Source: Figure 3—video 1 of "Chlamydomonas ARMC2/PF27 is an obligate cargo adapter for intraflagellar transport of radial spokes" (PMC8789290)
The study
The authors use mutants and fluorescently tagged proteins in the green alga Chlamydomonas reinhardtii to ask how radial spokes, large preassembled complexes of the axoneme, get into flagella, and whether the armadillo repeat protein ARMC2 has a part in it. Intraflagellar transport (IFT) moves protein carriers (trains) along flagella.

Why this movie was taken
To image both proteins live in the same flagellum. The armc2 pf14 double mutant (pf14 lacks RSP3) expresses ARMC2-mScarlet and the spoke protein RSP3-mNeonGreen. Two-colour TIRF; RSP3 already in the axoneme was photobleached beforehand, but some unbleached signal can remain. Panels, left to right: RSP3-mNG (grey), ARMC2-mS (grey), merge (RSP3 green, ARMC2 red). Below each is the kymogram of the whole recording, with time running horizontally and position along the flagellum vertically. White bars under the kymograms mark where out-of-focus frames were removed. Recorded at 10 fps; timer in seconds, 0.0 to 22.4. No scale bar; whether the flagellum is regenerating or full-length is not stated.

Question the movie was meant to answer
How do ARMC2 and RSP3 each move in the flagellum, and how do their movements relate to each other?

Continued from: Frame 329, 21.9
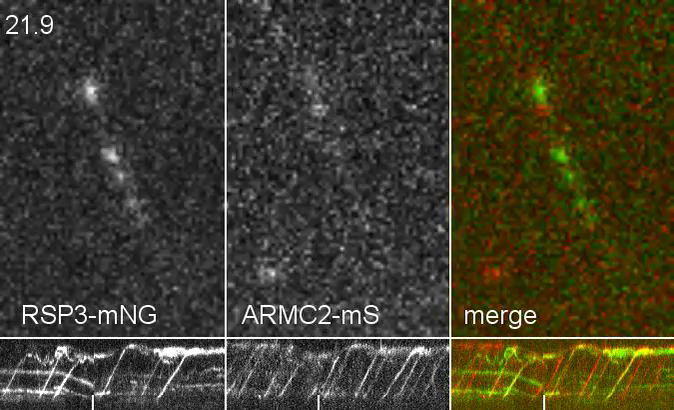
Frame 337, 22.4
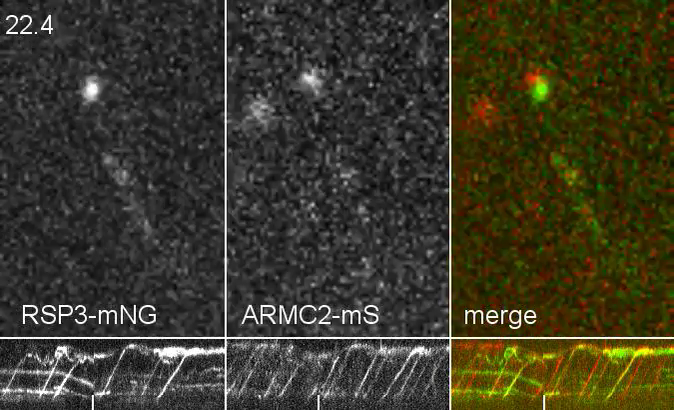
The apparently unloaded ARMC2 carrier reaches the flagellar tip and passes the RSP3 gathered there without moving it. ARMC2 lies just basal to the tip RSP3 at 21.9 s, spreads over it at 22.1 to 22.2 s, and sits on its tipward side at 22.3 and 22.4 s, while RSP3 holds its place. The train has probably run on to the end of its track, leaving the spoke material just short of it. Because a carrier without visible cargo can end up tipward of resting RSP3, such an offset alone does not show unloading. Faint ARMC2 already beyond RSP3 at 21.9 s may add to the final signal. No return run is seen before the recording ends.

The RSP3 spots farther back dim but keep roughly their positions, fitting docked or stalled spokes, with focus or tilt possibly causing the dimming. Faint ARMC2 on one of them at 22.4 s is too brief to show a new train.

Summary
Radial spoke material moves up the flagellum as cargo. IFT trains, inferred here from steady outward runs, probably carry RSP3 toward the tip with ARMC2 aboard. Six directed RSP3 runs can be followed, and ARMC2 accompanies all of them for at least part of the way: 0.4–2.6, 4.0–5.8, 5.4–7.8, 10.0–12.7, 14.2–15.9 (weak) and, most continuously, 15.8–18.6 s. Other ARMC2 carriers ran without detectable RSP3 at 1.4–3.8, 8.4–9.2, 10.3–11.3, 13.1–15.0, 17.8–19.5 and 20.0–22.4 s, with two fainter ones at 0.0–0.6 and about 18.9–19.9 s. Loaded trains passed stationary RSP3, probably docked spokes, which stayed behind. RSP3 twice stopped short of the tip while ARMC2 lay or moved further out (2.6–3.2 s and, less surely, 7.8–8.3 s). After the first stop it moved irregularly back and forth until 5.8 s, as expected of freed, diffusing spokes. RSP3 later gathered near the tip, where the final ARMC2 carrier passed it at 22.1–22.4 s without moving it. Neither protein made a clear return run. The docking of a newly delivered spoke was never resolved.

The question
The movie answers this largely. It clearly shows ARMC2 and RSP3 co-migrating toward the tip: the pair advances in step at 5.5–6.7 s and again at 15.9–18.6 s, matching the coinciding sloped kymogram tracks. ARMC2 also travels alone (8.4–9.2 s; 20.5–22.4 s), whereas RSP3 without ARMC2 is mostly stationary or moves slowly or irregularly. RSP3's directed runs therefore go with ARMC2, but not the reverse, as expected of an adaptor linking spokes to IFT. Some pairings flicker, and bleached RSP3 could hide cargo. IFT is not labelled, and there is no comparison without ARMC2, so direct binding and need for ARMC2 remain untested, and release is only suggested.

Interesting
1. More than half of the ARMC2 runs show no RSP3, and at 20.5–21.9 s ARMC2 passed RSP3 without collecting it. Loading may be confined to the base, or limited by spoke supply. In another recording of this study, labelled as an armc2 pf14 cell with tagged ARMC2 and no RSP3 transgene, ARMC2 still ran to the tip, so truly empty runs are plausible. In a long–short cell, ARMC2 signal is much stronger in the regrowing flagellum, so the frequent traffic here may mean this flagellum was growing, which is a guess. Test: compare loading in regenerating and full-length flagella, bleaching only the flagellum so that incoming RSP3 stays bright.

2. RSP3 can stop short of the tip while ARMC2 goes on (2.6–3.2 s; final offset 22.3–22.4 s). Spokes may leave the train before its turnaround, then diffuse until they dock. But at 16.4–16.8 s both proteins rested together behind the tip before ARMC2 faded, so adaptor and spoke may also leave the train joined. The positions are fairly clear; the sequence is a guess. Test: single-spoke tracking with a labelled IFT protein and a tip marker.

3. No clear ARMC2 return run follows its repeated arrivals. ARMC2 probably detaches at the tip and returns by diffusion: in that other recording, a single ARMC2 spot rested at the tip for about 1.6 s and then wandered back irregularly to the base. Kinesin-II also diffuses back after leaving trains at the tip (PMC5662288). Here, dim diffusing ARMC2 would be missed. Test: bleach all but the tip and follow ARMC2, with and without retrograde dynein inhibited.

